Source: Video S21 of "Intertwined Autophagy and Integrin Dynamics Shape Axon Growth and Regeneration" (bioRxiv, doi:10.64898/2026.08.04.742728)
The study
The authors culture explants of dorsal root ganglia from adult mice on laminin for three days, film vesicles in the outermost part of the axons, with or without cutting the axons or adding drugs, and ask how autophagy and integrin trafficking relate to axon growth and regeneration.

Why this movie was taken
It belongs to the test of rapamycin, an mTORC1 inhibitor used to increase autophagy. Explants were treated for 3 h (100 nM is the dose selected in the paper) before filming. The mice carry RFP-EGFP-LC3B; here only RFP is imaged, marking autophagosomes and autolysosomes alike (red). β1 integrin is labelled live with a far-red anti-CD29 antibody (apparently the cyan; the colour key is not printed). Single panel, spinning disk confocal, 1 frame per second for 2 min; clock 0 to 119 s. Scale bar probably 10 µm, as in the matching figure. The direction of the axon tip is not labelled.

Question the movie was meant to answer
Under rapamycin, where are the LC3 and β1 integrin signals in the distal axon, do they overlap, and how, if at all, do they move?

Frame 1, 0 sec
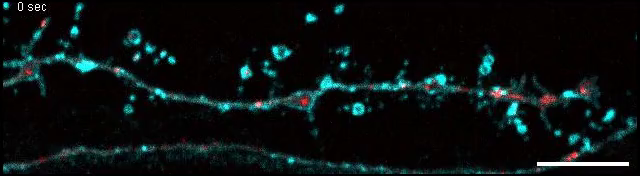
These are axons of adult mouse sensory neurons, which hold laminin through surface integrins containing the β1 subunit. Axons internalise integrins and then recycle or degrade them, so trafficking helps set how much adhesion is available for growth. Autophagy runs in the same narrow tube: in other neurons, autophagosomes form mainly in the distal axon, then dynein carries them toward the soma as they fuse with late endosomes and lysosomes. Rapamycin relieves mTORC1's brake on autophagosome formation; the movie asks whether integrin shares these compartments and their movement.

After rapamycin, LC3 is concentrated in discrete bodies within the main axon, notably a cluster in the stretch bearing short, filopodium-like side processes. One is elongated along the shaft, perhaps a tubular compartment or several in a row. β1 integrin lines the shaft and processes faintly, as expected of plasma membrane, and forms bright spots. In the close-up, integrin abuts and partly overlaps one LC3 body, while the neighbouring LC3 bodies have little. A few smaller spots on the shaft carry both signals, but at this resolution that could be neighbouring vesicles rather than shared cargo.

Many integrin-rich bodies, some ring-shaped, lie beside the axon; they are probably membrane swellings on fine processes or fragments left on laminin. Without an untreated axon here, the LC3 abundance cannot be credited to rapamycin, and one frame cannot show transport.

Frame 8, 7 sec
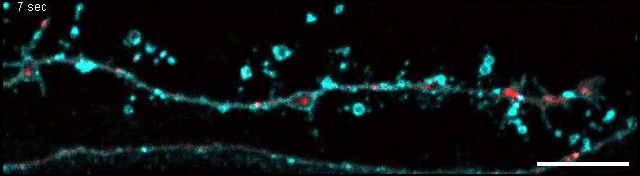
The axon is remodelling and moving its largest LC3 compartments, with an integrin-positive vesicle alongside. In the stretch with side processes, the LC3 body and the neighbouring elongated one close up into a single bright rod within about 4 s, then compact by 7 s. They may have fused or simply overlapped in the narrow shaft. The body shifts by roughly 1.5 µm toward the next LC3 body, within the range of motor-driven transport, though with the tip unmarked it cannot be called retrograde.

The integrin spot that overlapped this body travels the same way, mostly in the first 4 to 5 s, and ends at its front edge, while the spot behind it stays put. That suggests tethering or parallel travel rather than cargo shared inside one compartment. The next LC3 body stretches along the shaft with little net displacement. Most other LC3 bodies and the integrin swellings beside the axon hold still, so the motion is selective.

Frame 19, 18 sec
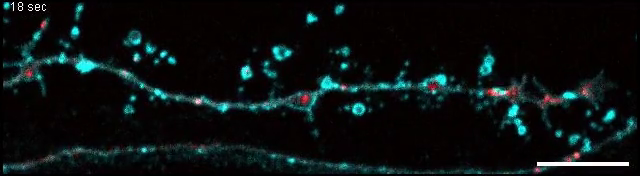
An LC3 compartment and an integrin spot now run together along the bare shaft, away from the fan-shaped, filopodia-bearing end. If that end is the tip, this is retrograde, as expected for dynein-driven autophagosomes. The pair sits still until about 7 s, covers about 6.5 µm by 13 s at roughly 1 µm/s, a pace that implies motors, then halts with both signals still together. Fixed shaft membrane cannot make an integrin signal travel, so this is co-transport, although one organelle and two linked vesicles look alike here. The pair passes a bright integrin patch that stays put, so most shaft integrin is not travelling. A fainter LC3 spot nearer the fan moves about 4 µm the same way.

In the process-bearing stretch, the large LC3 body reverses its earlier shift, so that was not sustained transport. Its integrin spot travels back about 2 µm with it, partly overlapping and partly trailing, which strengthens physical association but not shared lumen. The body stretches past the stationary integrin spot, while part of the neighbouring elongated LC3 compartment slides into the place it left. Other large LC3 bodies stay parked.

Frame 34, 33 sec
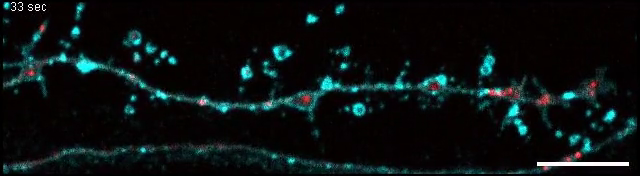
An LC3 compartment is carried quickly along the bare shaft, again away from the fan-shaped end. The fainter spot beside a parked integrin patch first seems to jump about 3 µm toward the fan by 21 s, though a second spot could mimic that. From about 22 s a carrier then covers about 12 µm to 31 s, at 1 to nearly 3 µm/s, running past the large parked LC3 body in the branched swelling before it slows. Such bursts and pauses fit microtubule motors, and that swelling does not block traffic. The parked integrin patches it passes are not displaced. Farther from the fan, the LC3 and integrin pair that halted at 13 s rests with both signals still superimposed.

In the process-bearing stretch, the large LC3 body oscillates by about 1.5 µm. Its integrin companion shifts back toward the fan by 20 s and stays there while the main LC3 mass pulls away by 26 s. At about 31 s it vanishes from that place, and integrin brightens on the LC3 mass, so it probably rejoined. The pairing is loose, which weakens my tethering idea, but it can re-form.

The fan-shaped end is spreading, as an advancing growth cone would.

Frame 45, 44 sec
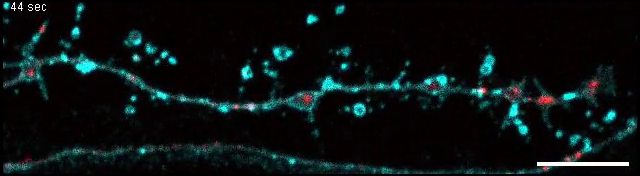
LC3 compartments now move both ways, so the one-way traffic I described at 18 s does not hold. In cultured embryonic sensory neurons, young autophagosomes near the tip also shuttle both ways, with kinesin and dynein engaged, before sustained retrograde runs. That could apply here, but RFP cannot report their maturity.

On the bare shaft, the LC3 compartment that carries integrin reverses and moves about 5.5 µm toward the fan, passing the stationary integrin patch. The integrin signal reverses with it, which argues for stable attachment. A second LC3 carrier comes the other way from the branched swelling. The two meet between about 39 and 41 s and apparently pass each other, since the strong integrin signal stays with the one nearer the fan; they end under 2 µm apart.

In the process-bearing stretch, the elongated LC3 material separates. One part slips about 2 µm away from the fan with an integrin spot just ahead of it, so these two travel together, while another integrin spot between the parts stays put. Most of the rest extends toward the fan at 40 s, and by 42 s the next LC3 body, about 3 µm on, is longer and brighter, suggesting delivery. Fusion and close packing look alike here.

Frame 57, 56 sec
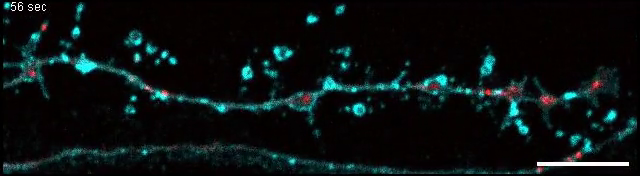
LC3 compartments now make a long directed run. On the bare shaft, the two spots that had met do not merge: they travel in tandem away from the fan-shaped end, about 10 µm in 12 s. That averages near 0.8 µm/s, within the range of dynein-driven transport if the fan is the tip. The trailing spot, the one that took integrin with it through its last reversal, keeps integrin superimposed all the way and leaves the parked integrin patch behind. Integrin and LC3 are therefore moving together, on one organelle or on two linked vesicles. In other neurons, autophagosomes and newly formed endosomes travel mid-axons separately [PMC12005423], so such a carrier is notable.

In the process-bearing stretch, the elongated LC3 body sends material back at about 52 s. The neighbouring body brightens by 54 s, about 3.5 µm away, then dims as LC3 appears just beyond it. This fits passage through that swelling better than lasting fusion, and the delivery I inferred at 44 s was likewise not permanent. Farther along, the LC3 and integrin spots that had moved together part by 56 s: LC3 turns back toward the fan while integrin sets off away from it, so this contact was reversible.

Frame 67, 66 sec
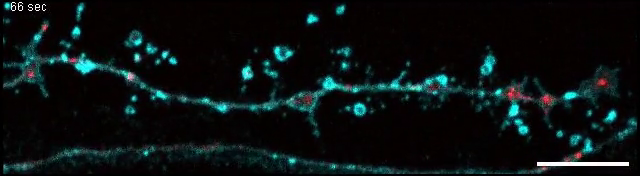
The tandem LC3 carriers uncouple, so each is probably driven by its own motors. Both still move away from the fan-shaped end, but in bursts: the leader covers about 8 µm, pauses from about 59 to 63 s, then passes a large integrin swelling that stays in place. The trailing spot waits until about 61 s, then moves about 4 µm, widening their gap to about 6 µm. Its integrin signal moves with it, past a parked integrin patch, and it ends beside another spot with both signals that was already there.

From the process-bearing stretch, an integrin spot leaves for the shaft at about 1 µm/s or more, with faint LC3 close behind. Both reach the integrin-rimmed swelling with its own parked LC3 by about 60 s. The integrin then nearly stops on the far side, whereas an LC3 carrier emerges and continues to about 13 µm from the start, so the two cargoes separate.

Behind them, an LC3 spot moves about 2 µm toward the fan, briefly overlaps a nearly stationary integrin spot, and joins the next LC3 body by about 63 to 65 s. Fusion and close packing remain indistinguishable. The fan-shaped end has roughly doubled in area since the start, and its LC3 body has moved outward with it.

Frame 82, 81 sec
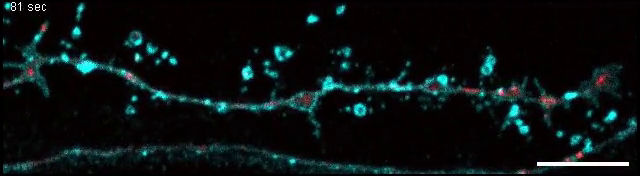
The two carriers that had run in tandem now go opposite ways. The leader pauses beside the large integrin swelling until about 72 s, then apparently reverses, passes the trailing spot at about 74 to 75 s and runs toward the fan. It covers about 16 µm from 75 to 81 s, with jumps up to about 3 µm/s, which implies motors, perhaps kinesin if the fan is the tip. Because the two spots overlap as they pass, a piece split from the trailing cluster is an alternative. The trailing spot stays, wavering within about 2 µm, and keeps its integrin signal. The LC3 carrier that left the process-bearing stretch near 56 s has crossed the branched swelling and moves on away from the fan, so opposite runs cross on the same shaft.

The process-bearing stretch sends out an elongated LC3 compartment, about 2 µm long, away from the fan. It slips past a stationary integrin spot, carries little integrin itself, and after 78 s drifts back by about 1 µm. The LC3 body behind it is dimmer by 81 s, consistent with export, though defocus is possible. LC3 in the integrin-rimmed swelling stays parked.

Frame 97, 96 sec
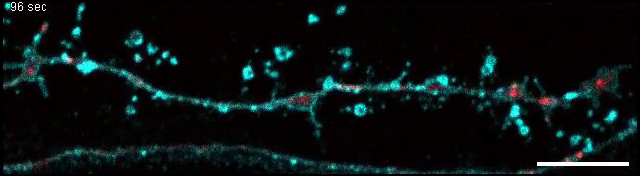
An elongated LC3 compartment leaves the process-bearing stretch for the bare shaft, so the small drift back I saw before 81 s was only a pause. It holds until about 84 s, then apparently enters the integrin-rimmed swelling, where LC3 brightens at 86 to 88 s. Elongated LC3 emerges beyond by 90 s while the LC3 parked there stays behind. By 96 s this material is roughly 13 µm from its start, at about 1 to 2 µm/s in bursts, a motor-driven pace. Exchange inside the swelling cannot be excluded. It shows some integrin signal at successive positions, so limited co-transport is possible.

An integrin spot with little LC3 also runs away from the fan, about 15 µm from 83 to 93 s, through the branched swelling. Integrin therefore has its own carriers too. The LC3 carrier heading toward the fan continues to 87 s, when it nears the integrin-rimmed swelling, so traffic is mixed.

Near the starting site, LC3 beside the integrin spot joins the next LC3 body by 91 s. The integrin dims and spreads but remains in place.

Farther from the fan, the LC3 spot that carries integrin resumes outward travel and reaches the far edge of the large integrin swelling by about 90 s without displacing it.

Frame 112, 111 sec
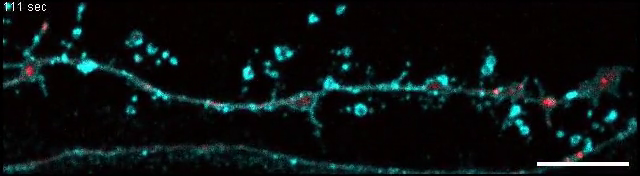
An elongated LC3 compartment continues away from the fan in bursts. It reaches the branched swelling by about 98 s and emerges beyond by 101 s. After lingering near the exit until about 106 s, it covers roughly 4 µm in the last 3 s, a speed that implies motors. If this is one compartment, it travelled about 15 µm, although exchange with LC3 inside the swelling is possible. The integrin spot that had run alone turns back about 4 µm toward the fan and stops near the lingering LC3, which then leaves it behind. A smaller LC3 spot heads toward the fan from 97 to 102 s, covering about 6 µm.

In the process-bearing stretch, a compact LC3 spot separates from the large body, leaving dimmer, scattered LC3. It overlaps an integrin spot at 98 s, runs about 1 µm past it, then returns by 111 s. The integrin spot barely moves, so their renewed overlap marks repeated encounters, not co-transport.

Farthest from the fan, the integrin-bearing LC3 carrier wavers by about 1 µm beyond the large integrin swelling until 108 s. It then runs about 4 µm in 3 s to the next LC3 body, which brightens as it arrives; fusion and overlap look alike.

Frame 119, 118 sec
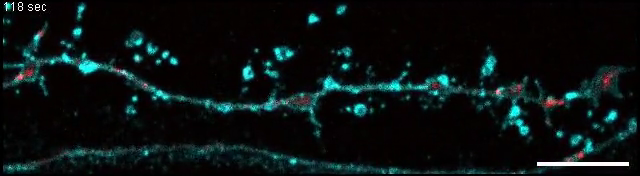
LC3 material leaves the body farthest from the fan within a second of this interval's start, so the carrier that arrived at 111 s probably passed through instead of fusing lastingly. The emerging spot runs on along a branch and reaches about 2.5 µm from the body by 114 s, at the edge of the view. It waits there, then apparently returns within about a second by 117 s and starts out again. It carries integrin signal at several positions, though at 116 s the integrin lies mostly behind it. Since the arriving carrier also bore integrin, this is probably the same pair, perhaps two loosely linked vesicles rather than firmly shared cargo.

On the bare shaft, an LC3 compartment leaves its integrin neighbour and passes another stationary integrin spot, covering roughly 10 µm away from the fan, mostly at 1 to 2 µm/s. Motors probably drive it, but its end position is less certain because another LC3 spot lies nearby.

In the process-bearing stretch, one LC3 body extends about 1.5 µm toward the fan without reaching the bright integrin patch. Most bright integrin remains parked.

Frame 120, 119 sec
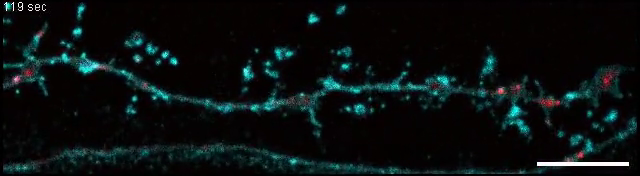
LC3 compartments are still being carried as the movie ends. On the bare shaft, an elongated one advances roughly 1.5 to 2 µm away from the fan-shaped end in this second, reaching the edge of the large integrin swelling, which stays put. Motors probably drive it. Farthest from the fan, the spot that had just left its LC3 body moves about 0.5 µm farther along the branch and still carries integrin signal.

In the process-bearing stretch, an LC3 spot now more fully overlaps the integrin spot beside it, after a shift of only about 0.3 µm; one frame cannot show shared cargo. Integrin dims everywhere at once, including beside the axon, while LC3 falls much less overall, so this is a focus or recording change and not internalisation.

Over two minutes, LC3 moved in bursts, pauses and reversals, and most bright integrin stayed parked. Many overlaps were brief, but one LC3 carrier apparently kept an integrin signal through repeated runs and reversals, and another integrin spot ran with little LC3. Integrin thus has at least two mobile forms here. Without an untreated axon here, none of this can be credited to rapamycin.

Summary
Adult sensory axons on laminin combine integrin-based adhesion with autophagic transport in one narrow tube. LC3 marks autophagosomes and autolysosomes. Here it occupies large bodies in swellings and in the process-bearing stretch, plus small carriers on the shaft. Integrin lines the membrane and forms mostly stationary patches.

LC3 carriers moved in bursts, often at 1 to 2 µm/s and up to about 3, implying microtubule motors. Early runs led mostly away from the fan-shaped end (to 33 s). One carrier then reversed and passed an oncoming one (33 to 44 s); the two ran in tandem away from the fan and uncoupled (44 to 66 s). The leader apparently turned back and ran about 28 µm toward the fan (75 to 87 s), while the trailing one stayed and later moved outward. An elongated compartment left the process-bearing stretch, crossed the integrin-rimmed swelling (85 to 90 s) and then the branched swelling (98 to 101 s). LC3 bodies repeatedly appeared to exchange material, but fusion and close packing look alike. Carriers passed integrin patches without displacing them.

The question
The movie answers this partly. LC3 and integrin share the distal axon but are mostly separate: large LC3 bodies carry little integrin, and most bright integrin patches keep their positions from 0 to 119 s while LC3 shuttles, with a bias away from the fan in the most frequent long runs. Many overlaps are passing encounters (63 and 98 to 111 s). A minority do move together. One LC3 carrier kept integrin superimposed through a run (7 to 13 s), a reversal (33 to 43 s), a return run (44 to 66 s) and outward travel (81 to 113 s), too consistently for chance overlap with shaft membrane. Integrin also travelled without much LC3, about 15 µm from 83 to 93 s. Resolution prevents telling shared cargo from two linked vesicles. Retrograde direction is inferred, and no rapamycin effect can be judged without a control.

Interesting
1. The fan-shaped end roughly doubles in area, mostly by about 80 s, and its LC3 body moves outward by about 2.5 µm (0 to 119 s) while the bright integrin patch behind it stays put. An advancing growth cone could carry an autophagic compartment with it, which would support the fan being the tip. Sure of the spreading, less of sustained growth. Test: longer imaging with actin and EB3 markers.

2. The LC3 body parked in the branched swelling holds its peak brightness to about 33 s, then loses about 40% by 66 s and nearly half by 119 s, while carriers pass through. LC3 bodies nearer and farther from the fan keep theirs, so bleaching does not explain the loss; local defocus might. The swelling could be an exchange station where LC3 compartments disperse or leave. Moderate confidence in the loss, low in the cause. Test: photoactivatable LC3, z-stacks and an independent volume marker.

3. Integrin-rich bodies beside the axon, some ring-shaped, hardly move. At least two also show LC3 signal; it fades gradually in one and largely persists in the other. They could be swellings on fine processes or adhesive fragments left behind. Sure of their immobility, not their identity. Test: a membrane dye to show continuity, then correlative electron microscopy.

